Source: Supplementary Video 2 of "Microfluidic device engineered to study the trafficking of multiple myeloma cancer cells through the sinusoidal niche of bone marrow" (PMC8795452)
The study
The authors build a two-chamber device mimicking the bone marrow sinusoid. A polyester membrane with 10 µm pores separates a flow chamber lined with human endothelial cells (EA.hy926) from a stroma chamber holding HS-5 stromal cells and MM.1S myeloma cells in collagen. They study how myeloma cells behave towards the endothelium and how it is affected.

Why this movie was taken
It is the overview live recording of the co-culture. According to the text, the chemokine CXCL12 (640 ng/mL) is added to the sinusoid medium after 26 h of culture, and imaging covers the next 4 h. Green: endothelial cells (CMFDA). Red: stromal cells (CMTPX). MM.1S cells are unstained, seen in transmitted light. Single top view; a yellow dashed line separates "Channel" (left) from "PSA" (adhesive layer, right). "Pore" labels membrane holes; red arrows mark MM.1S cells of interest; (i)-(iv) are areas enlarged in other videos; (v) and the white arrowhead are unexplained. Clock 00:00:00 to 04:00:00, 25 frames (about 10 min apart if evenly spaced). No scale bar.

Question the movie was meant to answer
How do MM.1S cells behave over 4 h relative to the endothelial layer and the membrane pores, and do stromal cells behave differently?

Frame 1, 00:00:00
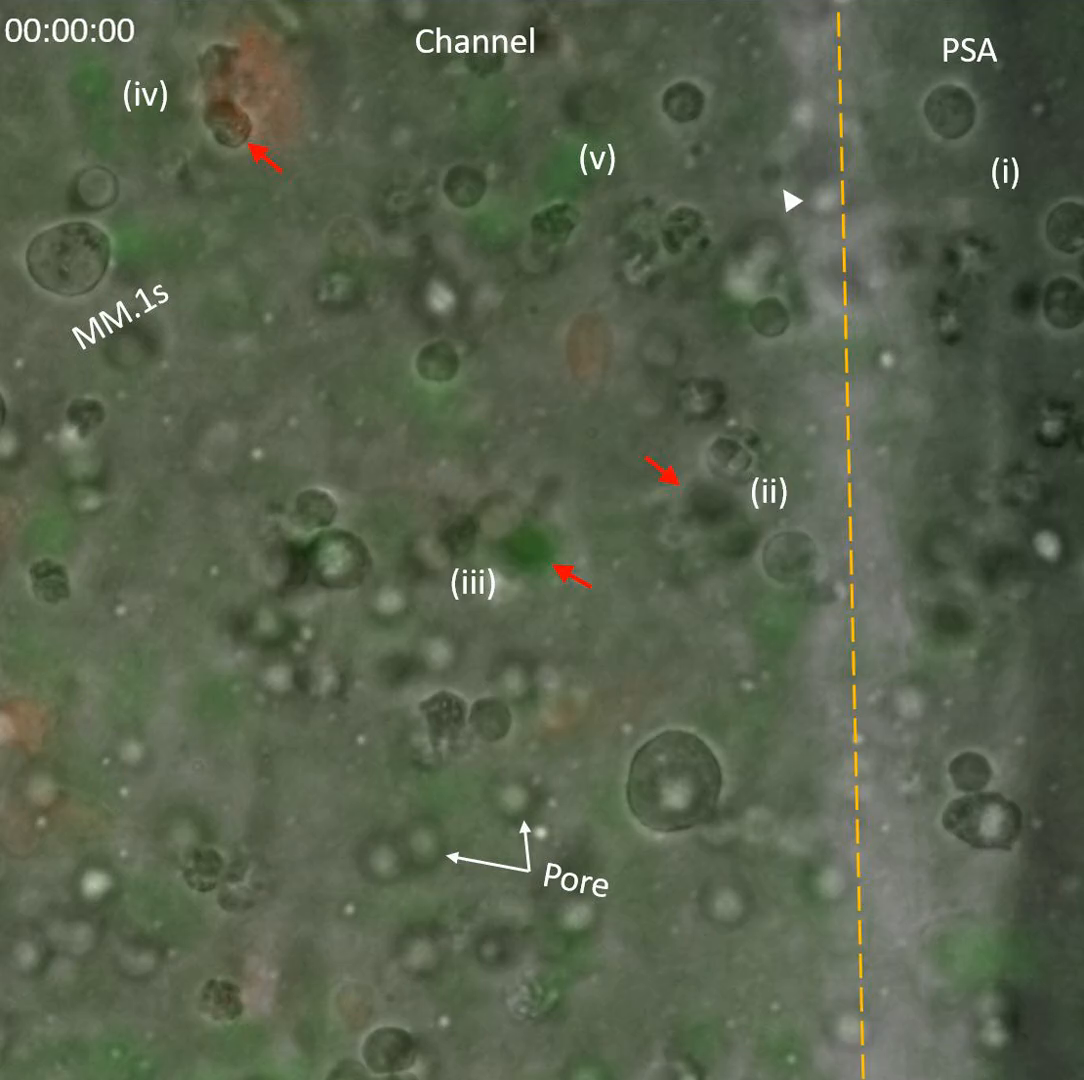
This co-culture rebuilds the wall of a bone marrow sinusoid: EA.hy926 endothelial cells line the flow side of a porous membrane, and MM.1S myeloma cells share collagen with HS-5 stromal cells on the other side. In marrow, stromal cells make CXCL12, which holds CXCR4-bearing plasma cells in the niche. Here CXCL12 is supplied from the sinusoid side, presumably just before this clock starts, so the gradient should draw myeloma cells toward the endothelium and the pores, which at 10 µm would probably require many of them to deform.

At the start, the unstained MM.1S cells are mostly rounded and scattered singly or in pairs, with no obvious polarised, crawling shapes. They look heterogeneous: some are smooth, a few are much larger, and others are shrunken and granular, probably stressed or dying after a day in culture. CMFDA signal is diffuse and patchy, so endothelial cells lie out of this focal plane and continuity of their layer cannot be judged. The few CMTPX-labelled stromal cells are also blurred; one overlaps a marked round cell at (iv), which may be contact or merely stacking in depth. Likewise, the compact CMFDA-bright body at (iii) could be a rounded endothelial cell or a myeloma cell overlying one. One frame cannot show migration.

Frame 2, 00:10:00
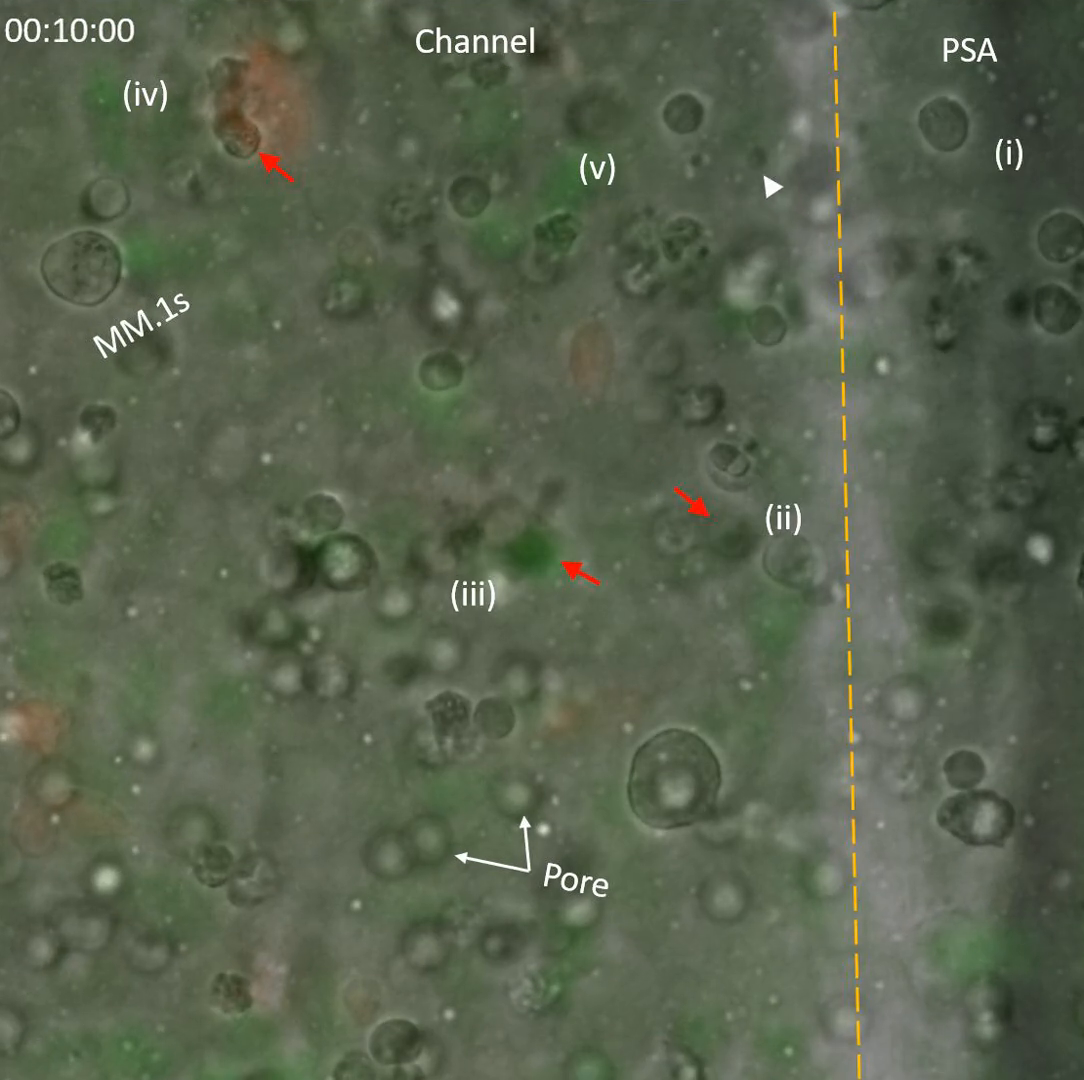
The myeloma cell marked at (ii) is the first to move: it leaves its place within ten minutes, apparently by way of a membrane pore. At 00:00 it is the dark, blurred body beside a second dark patch; by 00:10 it is gone and the marker points to that patch alone. The authors' enlarged view of (ii), focused on the membrane, shows the patch to be a pore and the round cell overlapping its rim at 00:00, with only the pore left at 00:10. Entry is therefore the likeliest reading, although the passage itself falls between two frames, and neither its direction nor a role for CXCL12 can be read from it.

Elsewhere, most cells shift slightly inward together with the membrane pores, so this is a change in the image rather than collagen contraction or chemotaxis. Allowing for that, the cell at (iv) keeps its position against the CMTPX-labelled stromal cell, and the CMFDA-bright body at (iii) stays put. The round cell near (i) looks slightly more oval, possibly an early shape change. For most cells, ten minutes may be too short for the gradient to form or for polarisation in collagen.

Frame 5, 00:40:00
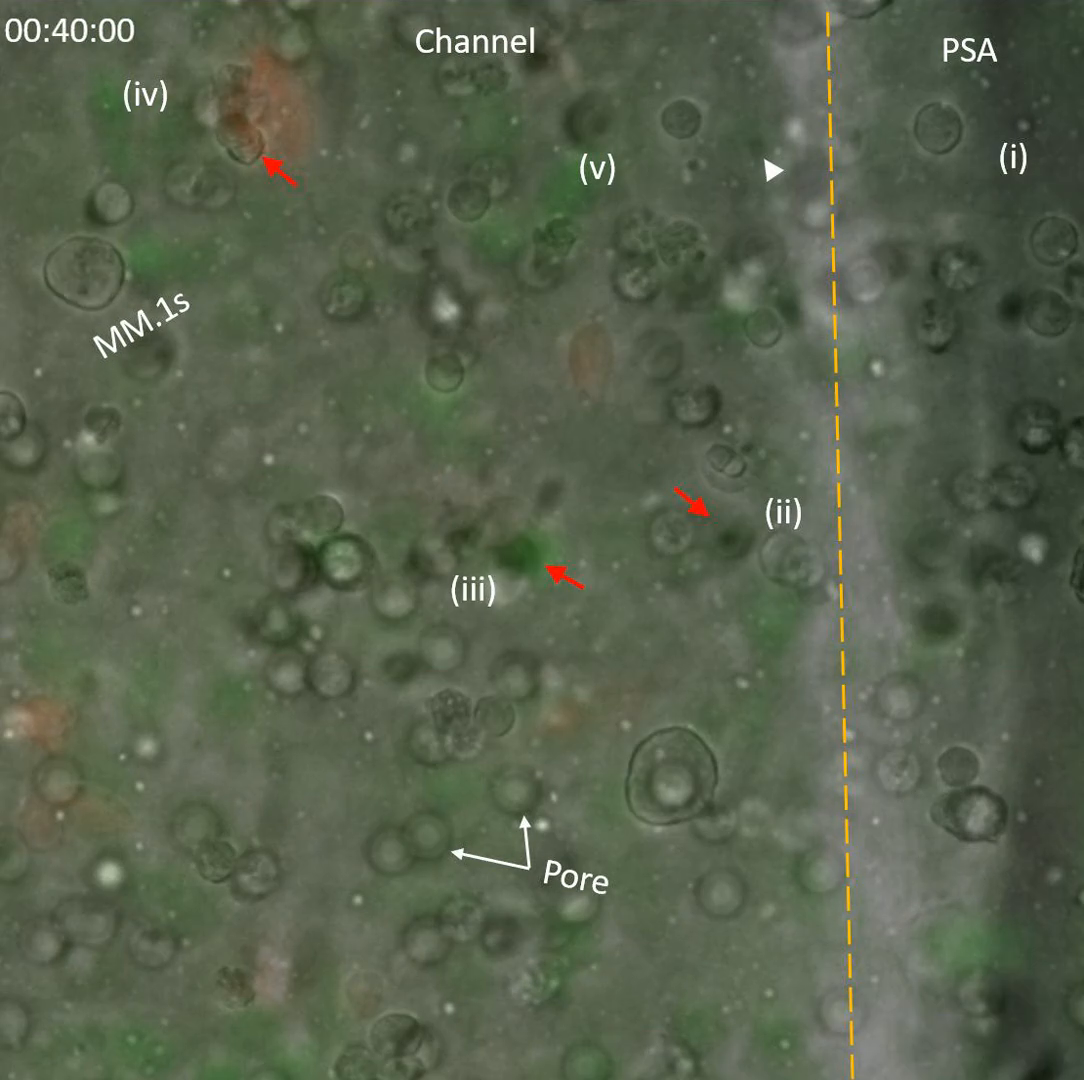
The clearest active change is at (iii), where an unstained myeloma cell creeps off the CMFDA-labelled cell it overlay and toward a neighbouring membrane pore. By 40 min the dark body has shifted by a fraction of a cell diameter, away from the adhesive side, leaving CMFDA signal exposed along its trailing flank. The CMFDA signal keeps its strength while the darkness moves, which favours two overlapping cells over one labelled cell changing shape. The authors' enlarged view, focused on the membrane, shows a smooth round cell beside the pore throughout, now overlapping more of its rim. This looks like a cell settling at an opening before any entry.

At (ii), only the pore remains marked and no cell reappears beside it, so the missing cell is still in the pore or out of this plane. The cell near (i) is round again, so its slight ovalness was probably not the start of polarisation. At (iv), the myeloma cell remains against the stromal cell, and the CMTPX-labelled cells neither spread nor travel noticeably. Several cells and pores look sharper together, which points to refocusing rather than new arrivals. Any response to CXCL12 is still confined to a few cells.

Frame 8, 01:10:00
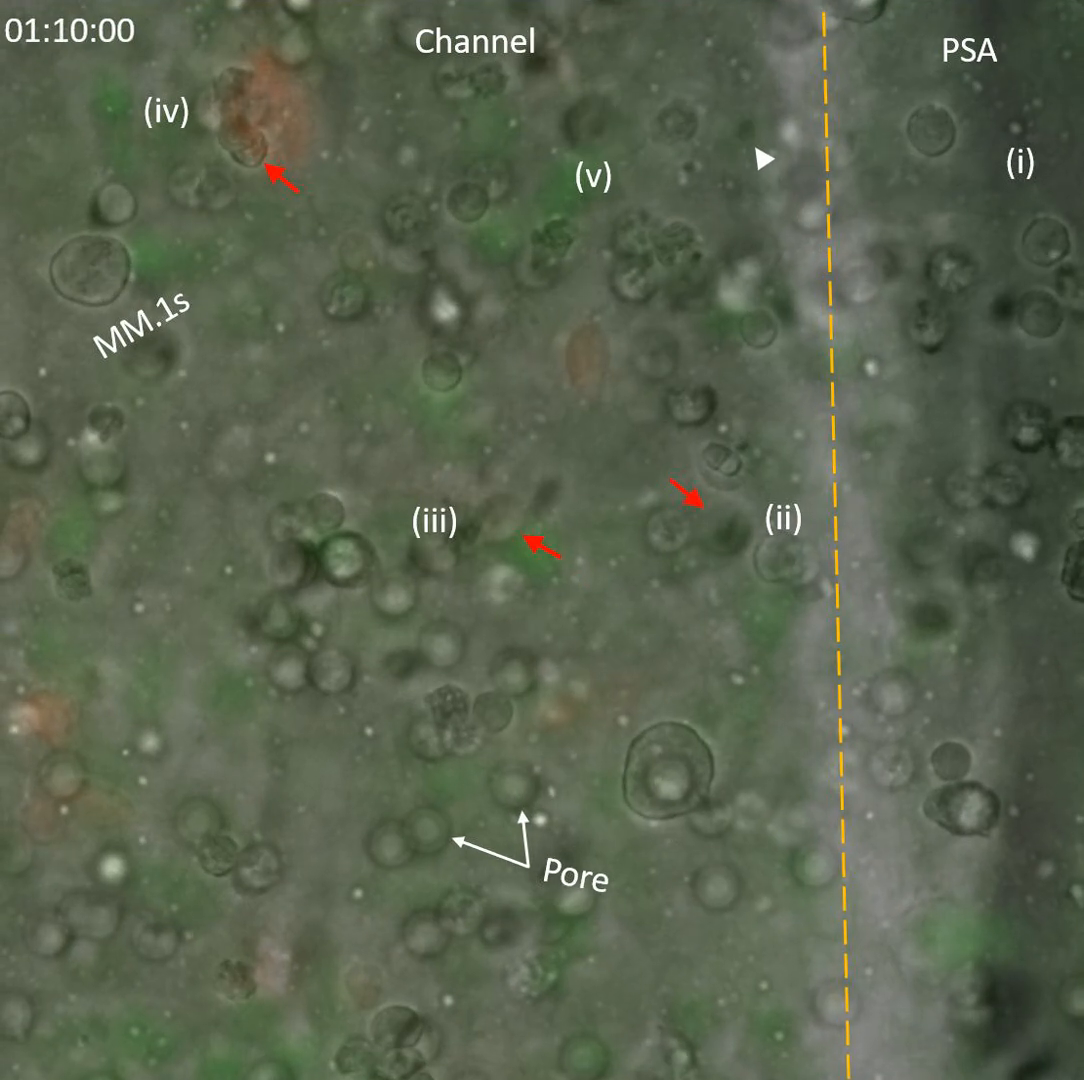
At (iii), the myeloma cell disappears beside its pore in a single quick step, probably by entering it. It is present at 00:40 and gone by 00:50, while the CMFDA-labelled patch stays behind at unchanged strength, so the departed cell was unstained and had overlain an endothelial cell. The pale body the marker now touches is not the cell in a new place: the authors' membrane-focused view shows it to be a pore, already there before, now with no cell at its rim. Ten-minute sampling hides the passage, and depth alone does not say which chamber the cell reached.

Between (v) and the adhesive, a smooth round cell loses its sharp edge between 01:00 and 01:10 and turns pale and granular, while the cells around it stay crisp. This fits loss of membrane integrity, so not every abrupt change here is migration.

The pore at (ii) shows no returning cell, and the myeloma cell at (iv) remains against its stromal partner. CMTPX-labelled cells show no clear migration. Two pore-side disappearances suggest active entry by individual cells, but do not demonstrate chemotaxis to CXCL12.

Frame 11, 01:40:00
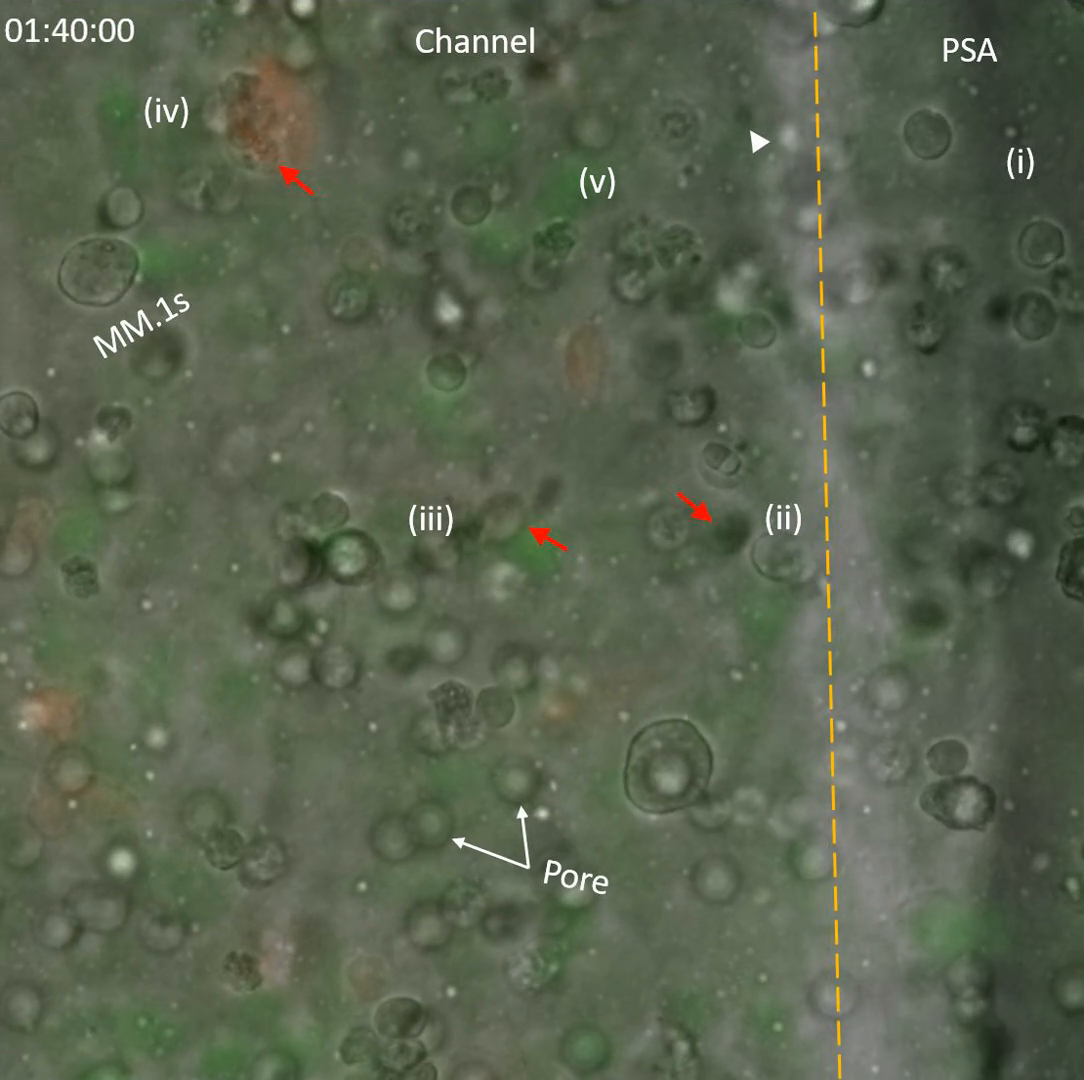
The myeloma cell at (iv) begins to lose the rounded lobe it held against its stromal partner. The lobe keeps a distinct edge at the border of the CMTPX-labelled cell until 01:30; by 01:40 only a faint outline around granules remains. The authors' membrane-focused view places this lobe beside a pair of fused pores and still shows it full-sized at 01:40, so entry is not yet visible. Flattening, sinking toward the pores or early breakdown all fit. The stromal cell itself stays in place.

Above (v), a dark body leaves abruptly between 01:20 and 01:30. A faint ring it had partly covered from the start is now a clear, pale-centred one, very like the labelled pores. This matches the disappearances at (ii) and (iii) and suggests another cell entering or leaving a pore-side position in one step. The body beside the oval CMTPX-labelled cell darkens instead, so simple refocusing does not explain both.

The round cell that turned granular beside (v) becomes a pale ghost around a shrinking core, as expected if its membrane has failed. The pores at (ii) and (iii) show no cell outside them. Movement remains a matter of single cells at single pores, with no shared heading toward CXCL12.

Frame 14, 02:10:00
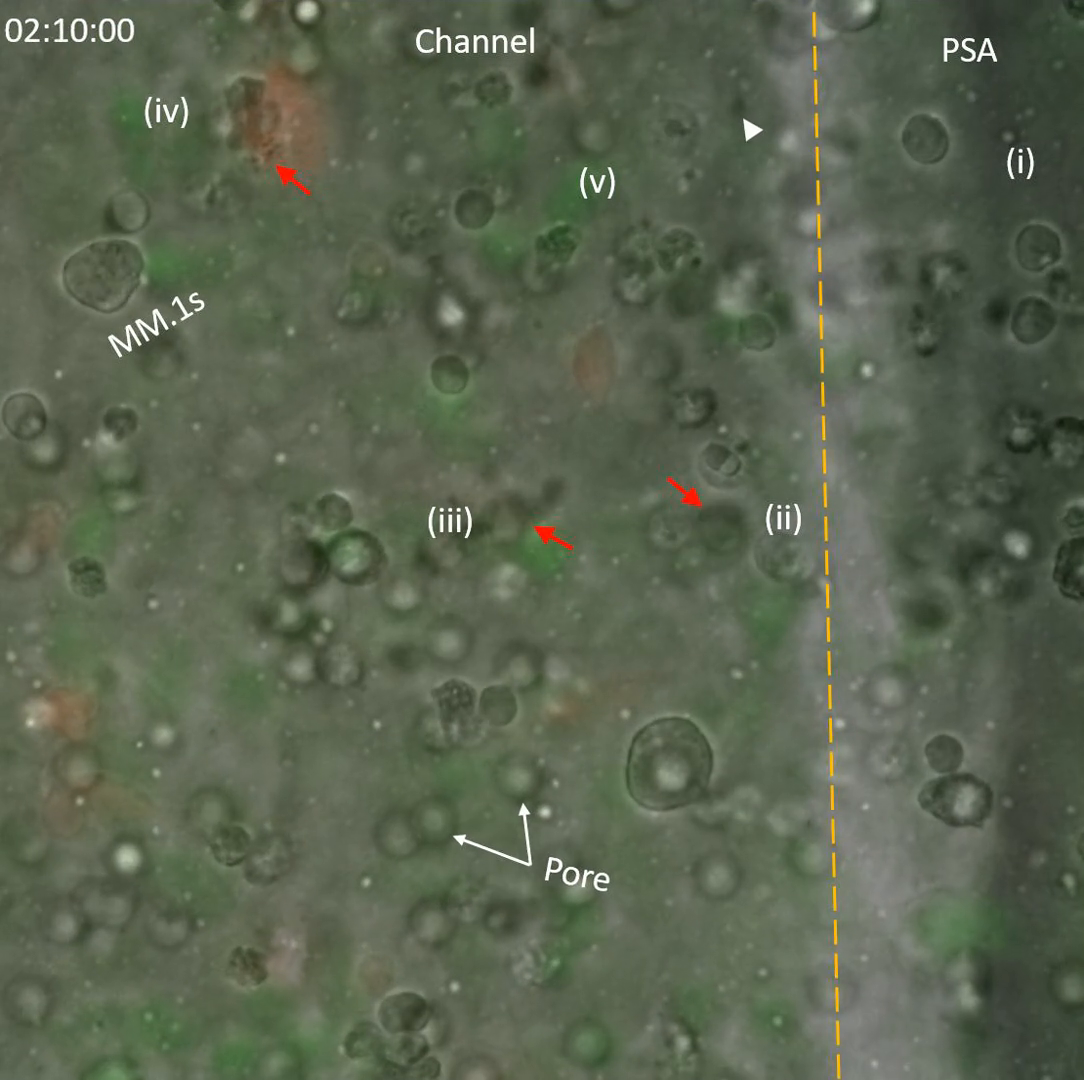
At (iv), the myeloma cell's rounded lobe is gone by 01:50, leaving granules along the stromal cell's flank. In the authors' membrane-focused view, the lobe beside the paired pores loses about three quarters of its area between 01:40 and 01:50, and only a remnant at the pore margin is left by 02:10. The authors label this a transmigration, and withdrawal into the pores fits. Rupture could also leave granules, so the cell's fate is not settled, but it is no longer a rounded cell resting on its stromal neighbour. Another unstained body keeps its place beside that stromal cell.

At (ii), activity resumes at the pore. Its compact dark appearance becomes broader and paler-centred at 01:50 and again by 02:10, with darkness gathering on the rim away from the large pale cell. This may be the hidden cell shifting within the pore or pushing back toward its rim.

The large labelled MM.1S cell changes from a smooth oval to a more blunt-cornered outline without travelling, probably through cortical actomyosin remodelling, though part of this could be a new focal level. The pore at (iii) darkens in place, so material may again be filling or covering it. The CMTPX-labelled stromal cells stay put.

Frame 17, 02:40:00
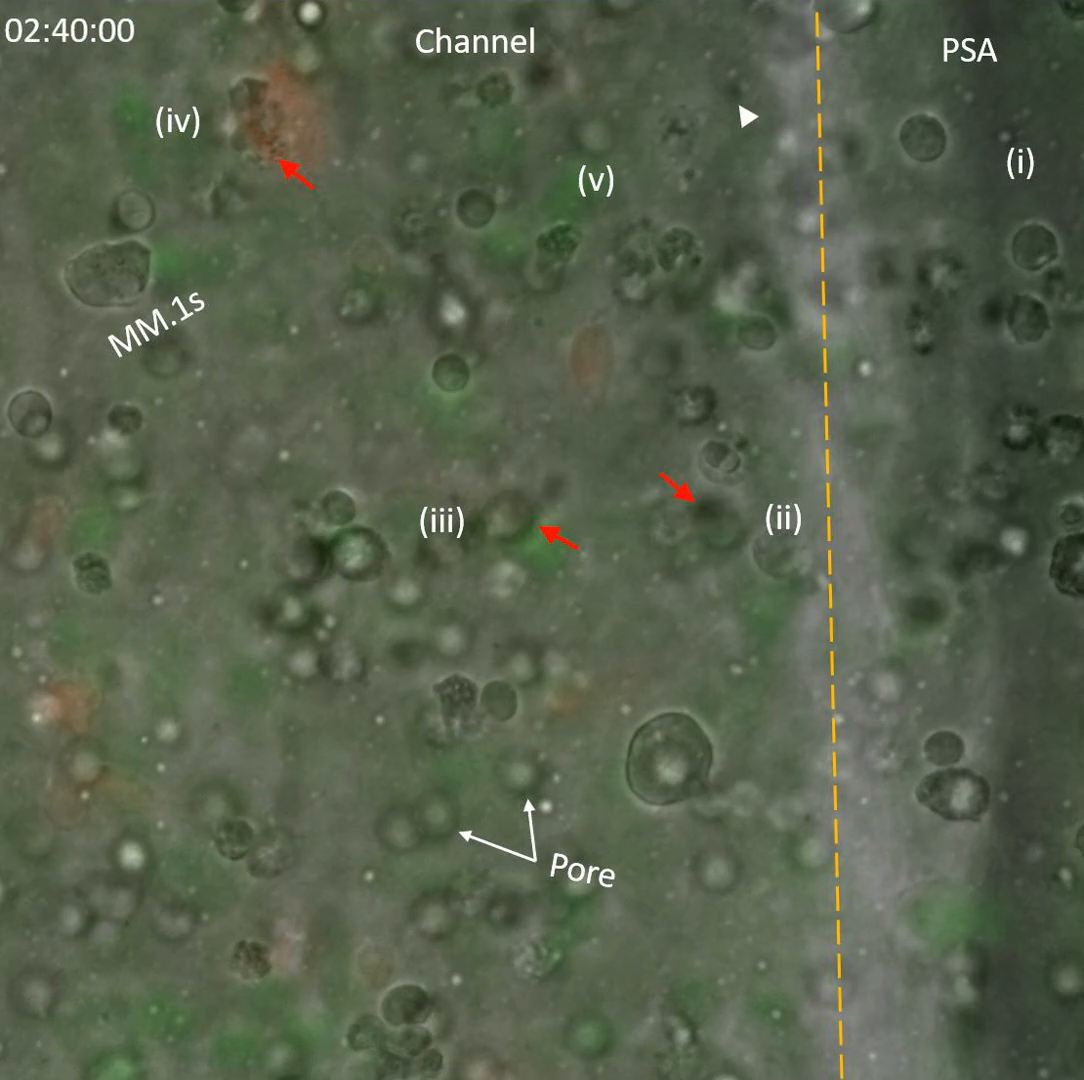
At (ii), a myeloma cell partly comes back out of the pore. By 02:20 a compact dark body sits on the pore's rim, on the side where the cell had vanished at the start, and stays there to 02:40, leaving the ring itself visible. The authors' membrane-focused view shows a small, faint-edged protrusion from the same rim over these frames, much smaller than the whole cell was. It is probably the same cell, though it was out of sight in between. Partial emergence suggests that pore passage is hesitant and reversible, not a one-way slide along CXCL12.

At (iii), the body at the pore regains a rounded, darker outline beside the CMFDA patch, and the membrane-focused view shows a thin crescent at the pore's rim by 02:40, so a cell edge may be emerging here too.

The large labelled MM.1S cell becomes flatter and longer, one end toward the neighbouring CMFDA patch. Its edge stays sharp and the change builds on the previous interval, so it looks like real reshaping, probably cortical and without net travel. Over the adhesive below (i), a once-round cell has turned blocky. CMTPX-labelled cells stay put, and no common heading appears.

